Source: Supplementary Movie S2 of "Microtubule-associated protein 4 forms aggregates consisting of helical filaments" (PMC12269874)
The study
The authors ask in vitro whether the microtubule-binding domain fragment of human MAP4 aggregates, and compare it with the corresponding fragment of human tau, using fluorescent quantum dots (QDs), electron microscopy and spectroscopy.

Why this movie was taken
It is one of a pair, one for MAP4 and one for tau, filmed under the same conditions. By file order this is tau, but no label in the frames names the protein, so MAP4 cannot be excluded. Purified bacterially expressed fragment (10 µM) was incubated with 50 nM QD, 10 µM heparin and 10 mM DTT in PBS at 37 °C in a well; there are no cells. Red is QD fluorescence, used as a probe for the protein. Single panel: a confocal 3D reconstruction in a box about 124 µm wide in x, with z ticks up to 150 µm. The clock (h:mm:ss) runs from 0:00:00 to 23:49:48; the frame interval is not stated.

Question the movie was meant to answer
Does the distribution of QD fluorescence in the volume change over about 24 h, and if so how, when and where?

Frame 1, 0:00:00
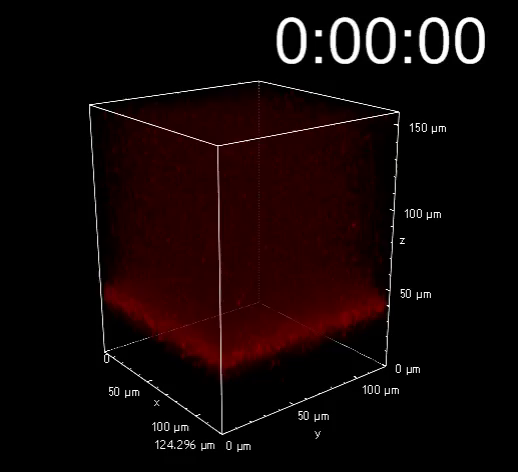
The system is a cell-free solution of purified microtubule-binding fragment, probably tau, though MAP4 cannot be excluded. In cells these repeat regions are largely disordered and positively charged, and they bind and stabilise microtubules. With no tubulin here, the fragment meets heparin instead. From other work on tau, this polyanion neutralises the repeats' charge and brings chains together, so that short hydrophobic motifs can stack into cross-β filaments that grow by adding monomers. DTT limits disulfide bonding between cysteines. QDs, at 1 per 200 protein molecules, serve as a sparse probe: if they are carried into assemblies, an even signal should become clumped and may settle. The experiment asks whether that happens over a day at 37 °C.

At the start, most of the fragment is probably still soluble, because QD fluorescence is a dim, nearly even haze through the volume, with only scattered faint specks and no network or large clumps. A brighter continuous layer lies about 35–50 µm up the z axis, with darkness beneath, so this is probably the well floor. QDs or protein may already have adsorbed or settled there, but signal loss with imaging depth could also contribute. QD signal alone cannot distinguish amyloid filaments from amorphous clusters.

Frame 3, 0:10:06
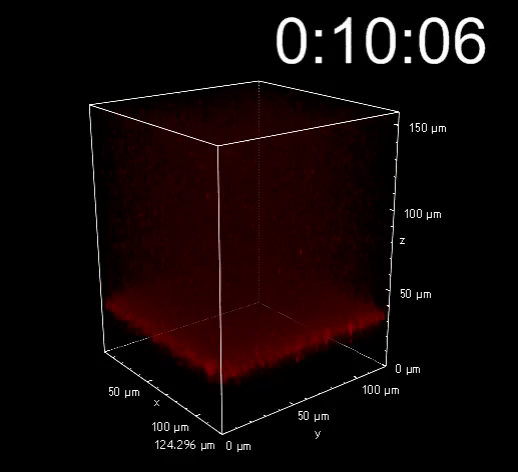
Ten minutes in, the fragment has not formed assemblies that the QDs can resolve, but the solution is already changing: the haze above the bottom layer is still nearly even, yet dimmer by roughly a fifth. Its few faint specks are not in the same places, as expected for small particles free to diffuse. The bottom layer is now about 4–5 µm lower along its whole length, looks slightly thinner and has also dimmed a little, with a few small brighter spots along its edge. A shift of the entire layer is more likely focus drift as the well warms than protein sinking, and those spots are too slight to call aggregates. Because haze and layer dim together, warming or bleaching could explain part of the loss.

Heparin may already be binding the fragment's positive repeats and gathering chains into small oligomers that take up QDs. In QD assays of a tau microtubule-binding fragment, the lag was short or undetectable [PMC6384891], so an early start would not be surprising. Clusters at this stage would be far below confocal resolution, and the haze would stay even.

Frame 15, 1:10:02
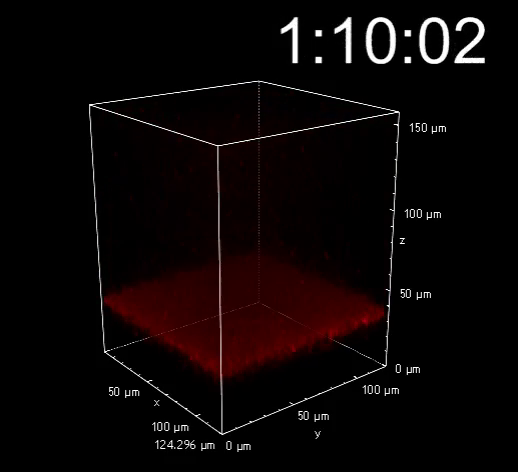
The QDs are being lost from the solution. The haze above the bottom layer goes on dimming in every interval since the start, and by 1:10 less than a fifth of its first brightness is left, with a few faint specks. It fades at all heights together; no clear zone spreads down from the top or up from the floor. The bottom layer has stayed about as bright since 0:10, with a sharper upper boundary and a more granular edge. General bleaching should have dimmed both, so the free QDs are probably being captured by protein or bound at the floor, although the layer shows no clear matching gain.

Heparin-bound fragment may be gathering QDs throughout the bulk into clusters too small, sparse or dim to resolve, which would suit a fade that is even with height. Alternatively, QDs or QD–protein complexes may diffuse to the floor and stick, needing no aggregation; single QDs are too small to sink this far in an hour. No network or large clump has appeared, so filament formation remains unproven.

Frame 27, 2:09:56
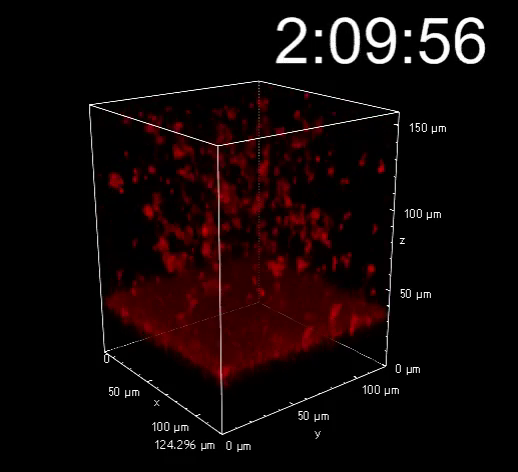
The protein is now assembling in the solution, and the assemblies are gathering QDs into clumps large enough to resolve. Scattered specks strengthen around 1:30, become numerous small spots by 1:40, and then grow quickly. By 2:00 bright clusters occupy most of the depth, and by 2:10 many are irregular clumps up to about 10 µm across, with dark gaps between them.

The first spots appear together over the middle and upper depths and are scarcest in the 20–25 µm just above the floor, so they probably nucleate in the bulk rather than growing up from the floor. The slow start and rapid rise fit a lag followed by elongation, with small assemblies then colliding and sticking. Filaments are too thin to resolve, so each clump could be a tangle of many, but amorphous heparin–protein precipitate would look similar.

The returning bulk signal argues that most QDs had not gone to the floor; many were probably in dim, dispersed clusters. Some clumps now lie on the bottom layer, perhaps settled or grown there.

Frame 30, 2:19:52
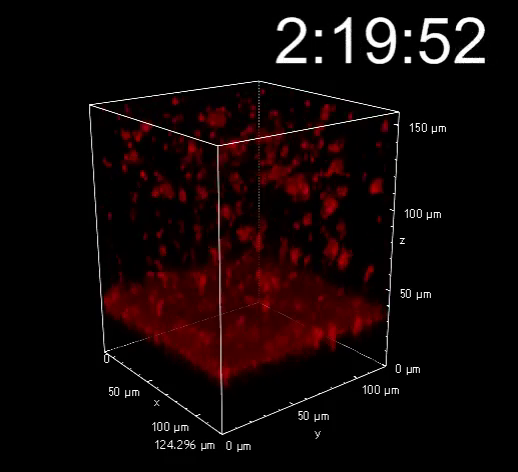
The assemblies are now settling as well as growing. Within ten minutes the floor layer becomes modestly brighter and, in places, thicker, by about 6 µm at the left corner, with many clumps embedded in it or standing on it. The solution is at least as well stocked as before, so this small gain could come from settling or from growth in place; settling is more likely for large clumps, though the movie does not follow any single clump down.

The suspended clumps are arranged quite differently and none can be matched confidently to an earlier one. They therefore remain mobile rather than locked into a gel spanning the volume. Even a loose, watery clump 10 µm across could probably sink tens to hundreds of micrometres in ten minutes, so many of these may have arrived from above the imaged box.

Their number and typical size have hardly changed, so any merging by collision and sticking is masked by arrivals and losses. The steady population suggests rapid turnover rather than a pause in aggregation.

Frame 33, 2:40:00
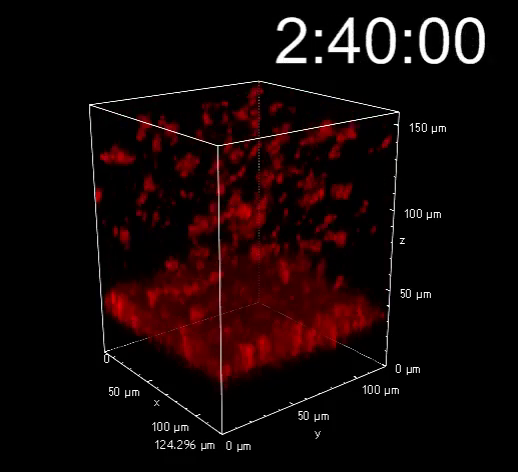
The assemblies keep raining onto the floor while the solution stays stocked. Over these twenty minutes the floor deposit becomes brighter and coarser, with packed clumps forming an uneven pile along its edges, yet clumps fill even more of the depth above it than at 2:20. That balance suggests that sinking clumps are being replaced, probably by material from above the imaged box and by continued growth and sticking in the bulk.

The suspended clumps have again been completely rearranged, and more of them are large, ragged or joined into chains and groups. Open, irregular shapes are what sticky particles make when they bind on contact without fusing, which argues against liquid droplets that coalesce. Many clumps slant the same way, most likely because they drift sideways while the z-stack is scanned, so the slant should not be read as fibril alignment.

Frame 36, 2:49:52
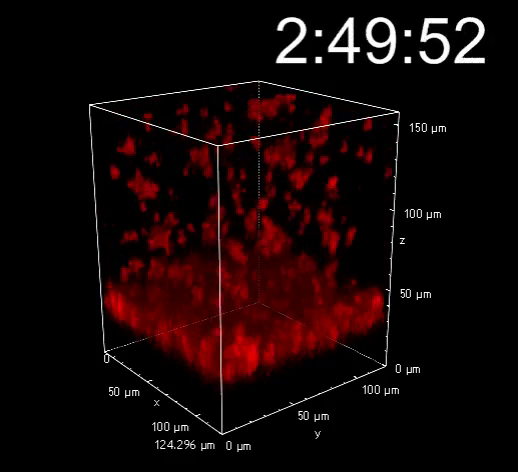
The suspended assemblies are coarsening while the floor deposit keeps growing. Many of the small specks and thin chains between clumps have gone, leaving more separate clumps with wider dark gaps. Some are ragged groups roughly 15–20 µm across. Collision and sticking probably sweep small assemblies into larger ones, which sink faster, although no single merger can be followed and a different set of clumps may simply have drifted in.

The deposit is brighter and more uneven, with a dense mound at its near corner and a higher pile at the right-hand corner. Such local build-up suggests that large clumps land and stay put instead of spreading, as sticky solids would. QD brightness still cannot show how much protein has arrived or whether it is fibrillar.

The slant shared by many clumps at 2:40 is now mixed, which further argues against fixed fibril alignment and fits changing drift during scanning.

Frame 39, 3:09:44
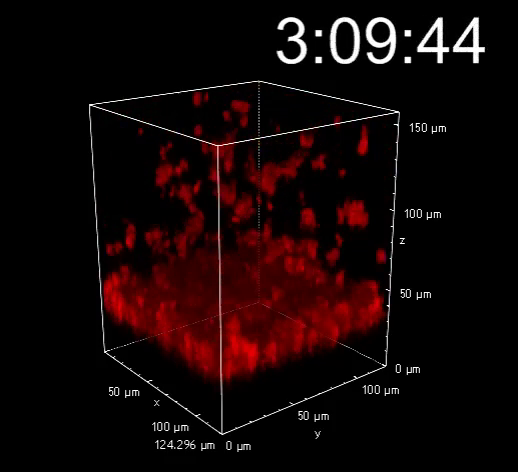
The suspension is now starting to thin, as settling probably outpaces the supply of new clumps. Over these twenty minutes the assemblies become fewer, with wide empty gaps, especially in the upper part of the volume, whereas at 2:40 losses and arrivals seemed balanced. Fewer free monomers and small clusters probably remain to feed growth, and less material is left above the box to sink in. A chance sparse patch drifting through could look similar.

Those still suspended include a compact cluster roughly 15–20 µm across and a branched, chain-like group several tens of micrometres long, although overlap in depth could join separate clumps in this view. Such open shapes again fit sticking on contact without fusion.

The deposit becomes lumpier, while the mound at its near corner and the pile at its right-hand corner stay in place. Landed assemblies therefore seem to hold where they fall, unlike the mobile ones above.

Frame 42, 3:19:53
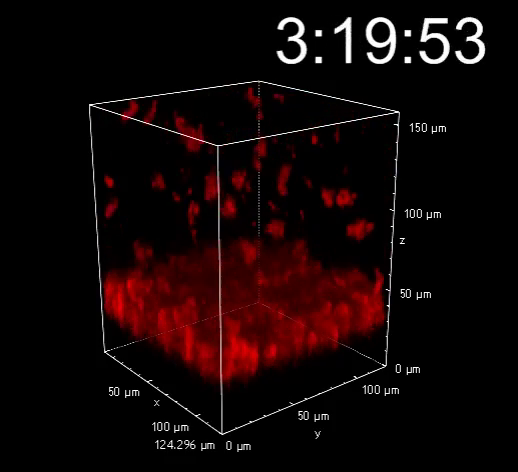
The suspension keeps clearing: the assemblies are now sparse and mostly separate, and the branched group of ten minutes ago is no longer in the volume. A second step of thinning makes a chance sparse patch less likely and supports settling that outpaces supply. Most remaining clumps are about 10–15 µm across or smaller, as expected if the largest sink first, although sideways drift could also have carried the branched group out of view. A few assemblies near the top of the box suggest that some material is still arriving from above.

The crowd of clumps just above the deposit toward the back has largely gone, leaving a clearer gap, so many probably landed. The deposit looks fuller and more continuous along its left-hand edge, while the near-corner mound keeps its place and outline. Landed assemblies therefore still appear to stick without spreading, and the floor is becoming the main store of QD-labelled material.

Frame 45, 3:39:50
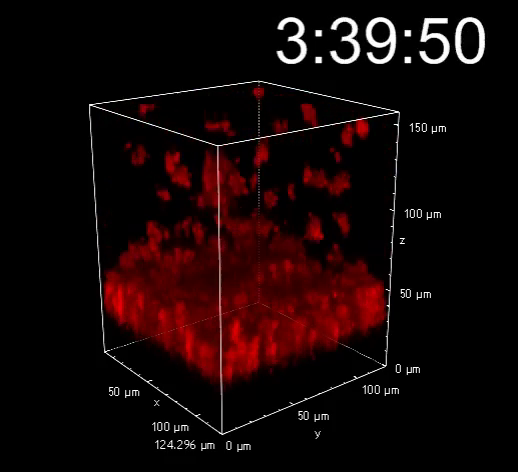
The suspension has been restocked, so my reading of steady clearing now looks too simple: assemblies reach the box in uneven bursts rather than in a smoothly falling supply. Their number is much as at 3:19, but the largest are bigger and together they fill about half as much of the view again, with several near the top. A broad, dim group roughly 30–40 µm across hangs high in the solution, although overlap in depth could be joining separate clumps. Delivery from above the box or by sideways drift is more likely than fresh nucleation, because these assemblies are already large and there is no new crop of fine specks.

The deposit builds up most toward the back and left, where clumps crowd on or just above it and close the gap seen at 3:19. The right-hand corner is brighter and fuller. The near-corner mound stays in place but looks less compact, so landed assemblies may shift or be covered locally, and are perhaps less firmly fixed than I suggested.

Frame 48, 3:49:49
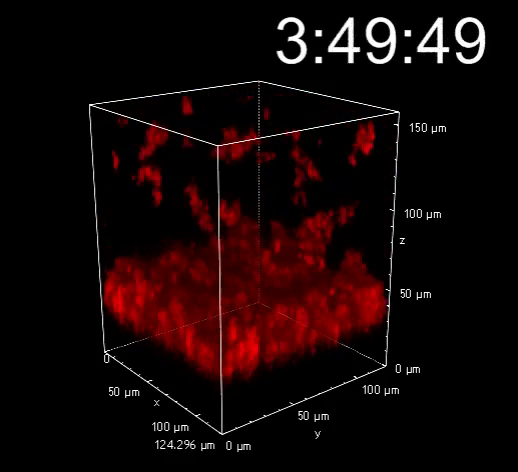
The suspended assemblies are now mostly elongated and branched chains, and the solution between them is emptier. Several chains are roughly 20–40 µm long, while the single clumps of ten minutes ago and the broad, dim group are no longer there. Sticking end to end or side to side without fusing probably builds these open shapes, although overlap in depth could exaggerate their length and the clumps cannot be followed one by one. Open chains also trap water and drag, so they should sink more slowly than compact clumps of equal mass.

A large granular group now stands on or just above the deposit toward the back right, with an arm reaching up into the solution. It may be a chain caught landing. The clumps above the left side have gone and the left corner is thicker, which fits landing there. The near-corner mound is brighter and fuller in the same place, so my doubt about how firmly landed material holds now looks overstated.

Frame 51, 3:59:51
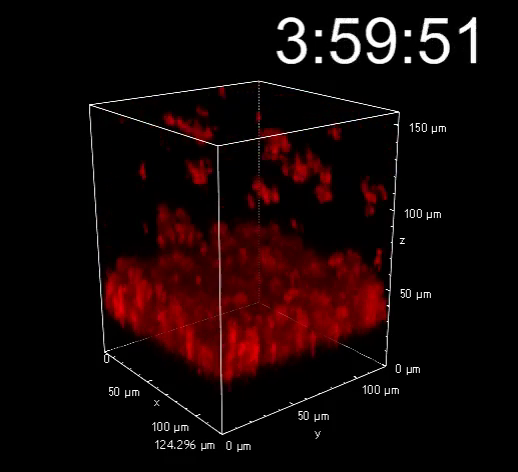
The suspended assemblies have turned over completely again within ten minutes, at roughly the same abundance, so material is still entering the box about as fast as it leaves. Clumps now sit with a loosely joined chain some 40–50 µm long, although overlap in depth could link separate pieces. Few fine specks accompany them, so supply from above or the side remains likelier than new nucleation. The mix of compact and open shapes means the predominance of chains at 3:49 was probably just that batch.

The tall granular group and its arm at the back right are gone, and the deposit there is lower but more continuous, with the notch beside the right-hand pile partly filled. The group may have landed and flattened or drifted away, so it was not firmly anchored. Another granular group now stands on or just above the back left. The near-corner mound is nearly unchanged, suggesting that buried material is held while loose surface clumps can still move.

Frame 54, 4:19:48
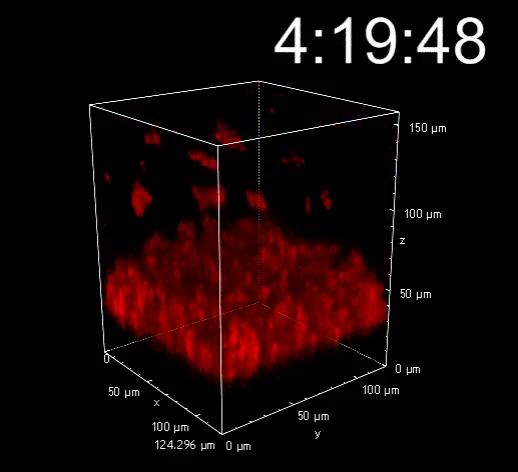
The balance tips back toward clearing: over these twenty minutes more QD-labelled assemblies leave the solution than enter it. The loose 40–50 µm chain is gone, and most remaining clumps are separate, roughly 10–20 µm across, with the right-hand side of the volume nearly empty. This fits falling supply from above, although the bursts seen earlier mean that another batch could still arrive. Few fine specks are visible, so there is still no sign of a new round of nucleation, perhaps because little free protein remains.

The deposit gains what the solution probably lost. It stands higher and more continuous along the back and right, filling in the notch beside the right-hand pile. The granular group at the back left no longer stands apart and has probably merged into the deposit's lumpy upper surface. The near-corner mound keeps its place but is rounder and more sharply set off from its surroundings, so landed material may still pack or rearrange locally. QD signal cannot show whether that packing involves fibrils.

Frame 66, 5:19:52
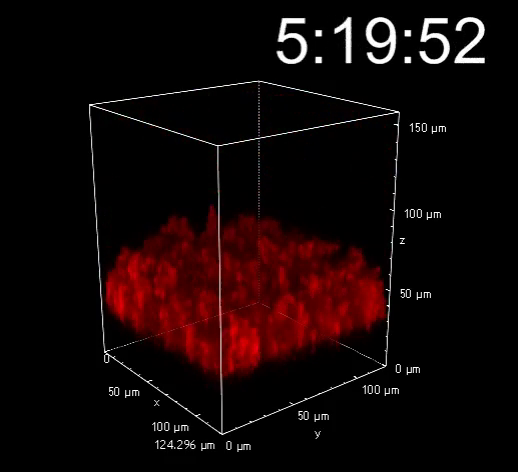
The QD-visible assemblies have now cleared from the solution, leaving the floor deposit as their store. The large clumps leave within about ten minutes, followed by sparse small pieces and short chains. A few arrive near the top as late as 5:00, and none is visible by 5:20. Big assemblies sinking first, with small stragglers from above, would give this fast-then-slow order. It supports my reading that supply was running out, with the earlier bursts only interrupting the decline.

No even haze returns and no new specks appear, so the assemblies are not visibly releasing QDs or seeding another round in the bulk. Soluble protein carrying no QDs could still remain.

The deposit gains little height, as expected from so few late arrivals. Its back-left lumps and the notch between them largely persist, so even the upper surface is now fairly stable, unlike the mobile groups seen earlier. A thin spike beside the notch may be a late piece that has just landed. The near-corner mound stays in place, as bright and as sharply set off as at 4:19, so landed material holds firmly there.

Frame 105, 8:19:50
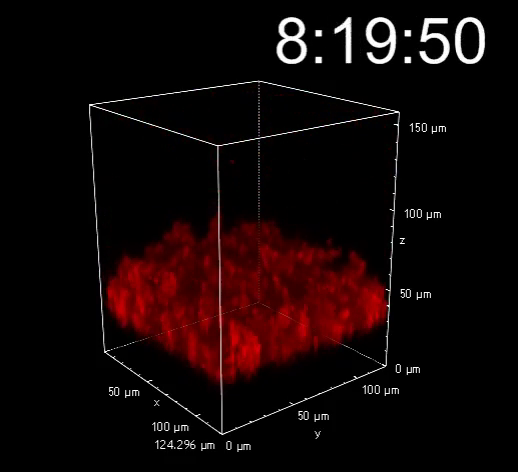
The aggregation reaction has reached a plateau that the QDs can follow: over three hours the solution gains no new crop of assemblies, and the deposit holds its shape. The clearing at 5:20 was a pause, however. A sparse trickle of small pieces is present at most times checked, including about five at 6:00, most of them just above the deposit, and three at 7:30, some elongated and about 10 µm long. They thin out to one faint speck by 8:20. These are probably the last slow-sinking assemblies, or fragments shed from elsewhere.

The deposit keeps its back-left lumps, the notch and the near-corner mound, and even the thin spike persists, though shorter. A liquid layer would be expected to smooth out over hours, so this favours a cross-linked, solid-like pile, whether fibrillar or amorphous. The pile's upper and lower boundaries both drop by a few micrometres, which is mostly focus drift; the top may drop slightly more, leaving room for slight compaction. Fluorescence falls by only a few per cent and no haze returns, so QDs appear firmly trapped, with little visible release.

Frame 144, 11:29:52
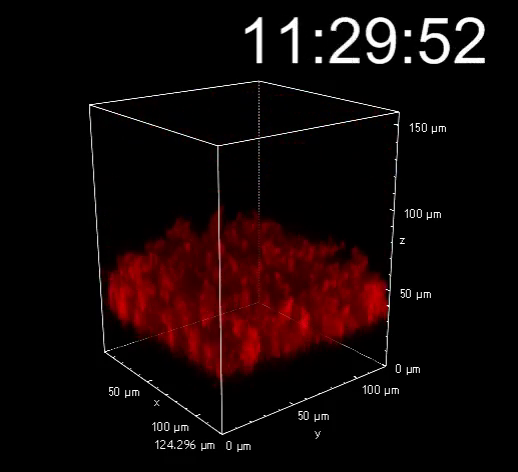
The plateau holds for another three hours: the deposit keeps nearly all the QD signal, and the solution gains neither haze nor a new crop of specks. A thin trickle of small, elongated pieces still crosses the volume, with three near the top at 8:50 and usually one to three at a time until about 11:00, but none is visible now. Such late pieces are probably slow-sinking remnants or fragments shed from elsewhere in the well. They are too few to suggest renewed nucleation, and too few to add visibly to the pile.

The deposit keeps its back-left lumps, notch and spike, which again favours a solid-like, cross-linked network. Its upper and lower boundaries rise together by a few micrometres, as focus drift would produce, so the slight compaction I allowed for at 8:20 gains no support. The near-corner mound has dimmed by roughly a sixth and become less distinct, while streaks beside it stand out more and the pile as a whole hardly changes. Local rearrangement, or a slow sideways creep of the pile through the edge of the imaged box, could do this. QDs remain trapped, but whether fibrils hold them is still unresolved.

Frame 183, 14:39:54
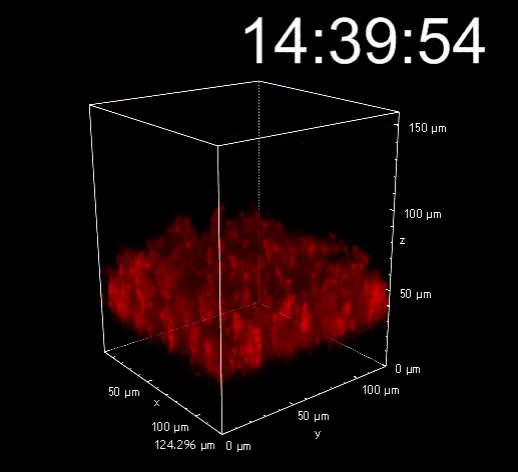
The plateau holds for a third long stretch, and the last trickle of suspended assemblies seems to be running out. Small pieces appear just above the deposit at 11:50, as a broken chain high near the right-hand edge at 12:00, as a single bright speck at 12:10, and as a short chain near the top at 13:10. None follows up to 14:40, though a passage between stacks could be missed. This fits a dwindling stock of slow-sinking remnants better than continuous shedding from the pile. Still no haze or fine specks return, so neither QD release nor a new round of assembly is visible, although QD-free protein could remain in solution.

The deposit keeps its height, back-left lumps, notch and spike, with no steady compaction or spreading. The near-corner mound can still be made out in the same place but has not regained the brightness it lost before 11:30, so that was a lasting local change rather than a flicker. Elsewhere, bonds within the pile appear to hold for hours, but this would suit either tangled fibrils or a cross-linked amorphous precipitate.

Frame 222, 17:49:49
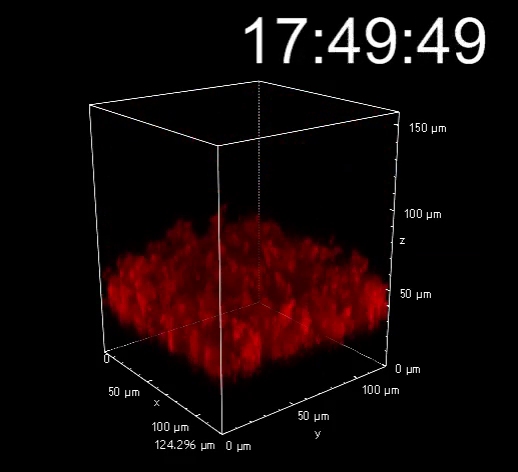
The plateau continues, with the assembled protein and its QDs almost entirely locked in the floor deposit. The only suspended object in these three hours is one faint, tiny speck near the left edge of the volume at about 17:30. This strengthens the idea that the slow-sinking remnants are nearly exhausted, and argues against continuous shedding from the pile. The solution stays free of haze and new specks, so neither QD release nor a fresh round of assembly is visible.

The deposit keeps its back-left lumps, notch, spike and near-corner mound. Its upper and lower boundaries stay within about 1–2 µm, no more than they fluctuate from one stack to the next, so there is no sign that this loose, water-filled network is packing down under its own weight. Survival of such fine surface relief again favours a solid-like network over a flowing liquid, without showing whether it is fibrillar.

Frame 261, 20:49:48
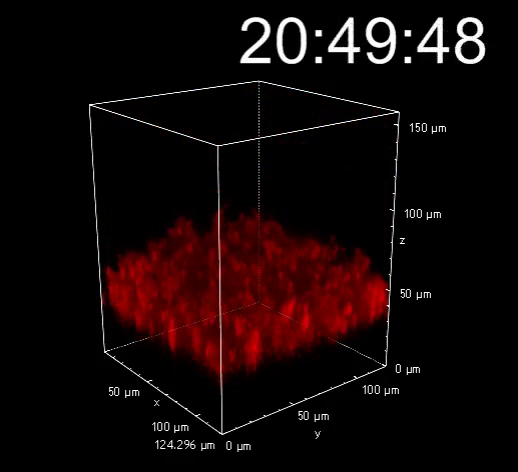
The aggregation system stays at its plateau for three more hours, with the QD-labelled assemblies held in the floor deposit. A single barely visible speck at about 20:10 is all that appears above it, and no haze returns. The clear solution again argues against shedding, visible QD release or a second round of assembly, although QD-free protein or small, unlabelled filaments could still be exchanging unseen.

The deposit keeps its back-left lumps, notch, spike and right-hand pile, and its upper surface toward the back is no lower than at 17:50. The network therefore seems stiff enough to carry its own small weight in water. The near-corner mound now looks narrower and streakier and is a little dimmer than at 17:50. Its outline varies from stack to stack, but its brightness has drifted down slowly, so some local change is probably real. Persistent bonds elsewhere still do not distinguish tangled fibrils from amorphous precipitate.

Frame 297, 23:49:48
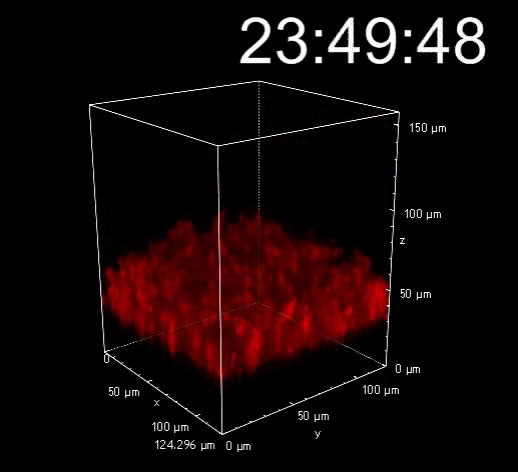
The system ends the day at the same plateau, with its QD-labelled assemblies held in the floor deposit and the solution above still free of visible pieces, haze or new specks. The deposit keeps its height, back-left lumps, notch and right-hand pile, and a trace of the spike. The near-corner mound shows a broad arch again, but it is now about a third dimmer than at 5:20, against less than a tenth for the deposit as a whole. Even bleaching would not single it out, so material there has probably rearranged or crept slightly out of the imaged box.

The QD redistribution was therefore almost confined to the first quarter of the day: fading of the haze from the start, rapid clumping in the solution from about 1:30, settling from about 2:20, and near-complete clearing by 5:20, with a thin trickle afterwards. The deposit then held for over 18 hours with no visible dissolution, as expected of a solid-like network whose bonds rarely break. Amorphous precipitate could behave this way, but in earlier work a tau microtubule-binding fragment with heparin and DTT formed fibrils that contained QDs, and almost all of it pelleted [PMC6384891]. If this is tau, tangled fibrils are the likelier content.

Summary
Purified microtubule-binding fragment, probably tau, assembles in a cell-free solution and carries QDs from an even haze into a lasting floor deposit. Heparin probably neutralises its positive repeats and lets chains associate, as known for tau. The haze fades from the first ten minutes to 1:10, at all heights together, perhaps as QDs enter clusters too small to resolve. Specks strengthen from about 1:30, and by 2:10 irregular clumps up to about 10 µm across fill most of the solution, which fits growth and sticking in the bulk. From 2:20 settling builds up the floor layer, while clumps and open chains keep passing through in uneven batches, probably from above the box. Most are gone by 4:30, with small pieces trickling through until about 13:10 and only single faint specks later. The deposit then keeps its main relief to 23:49:48, with no visible return of QDs to solution. It behaves like a sticky, solid-like network. The QDs cannot show whether it is fibrillar, but a tau fragment under similar conditions formed fibrils that contained QDs, and almost all of it pelleted [PMC6384891].

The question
Yes. QD fluorescence changes from a nearly even haze above a thin floor layer (0:00:00) to clumps throughout the depth (2:40:00), then to sparser chains above a thick deposit (3:49:49), and finally to a deposit with almost clear solution above it (8:19:50, still so at 23:49:48). Nearly all of the change falls in the first 5:20. The movie answers clearly for QD distribution, but only partly for protein aggregation: no frame shows unlabelled protein, fibrils or a QD-only or heparin-free control. It cannot identify the protein by itself. The companion movie, probably MAP4, also shows fading haze, drifting clumps and clearing by about 5:20, but its clumps are smaller and settle on a floor layer that is bright from the start.

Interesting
First, the haze fades before clumps are visible, starting within ten minutes. Small clusters may capture QDs early, or QDs may stick to the floor; the even fade with height and the later return of bulk signal favour clusters. I am sure of the fading, less sure of its cause. Fluorescence correlation spectroscopy, light scattering and QD-only wells could test this.

Second, suspended assemblies include ragged, branched chains (3:49:49), suggesting sticking without fusion. I am fairly sure of the open shapes, less sure of the mechanism, because overlap and drift during scanning distort them. Faster imaging in thin chambers could follow collisions; varying salt could test charge-driven sticking.

Third, the deposit's lumps and notch persist for over 15 hours (8:19:50 to 23:49:48), and its total signal falls by less than a tenth after 5:20, while the mound at the near corner dims by about a third. I am confident that the pile resists flow, but molecules could still exchange or creep within it. Photobleaching recovery with labelled protein, dilution or heparinase, and electron microscopy of sampled deposit could test exchange, whether heparin still holds it together, and whether it contains fibrils.

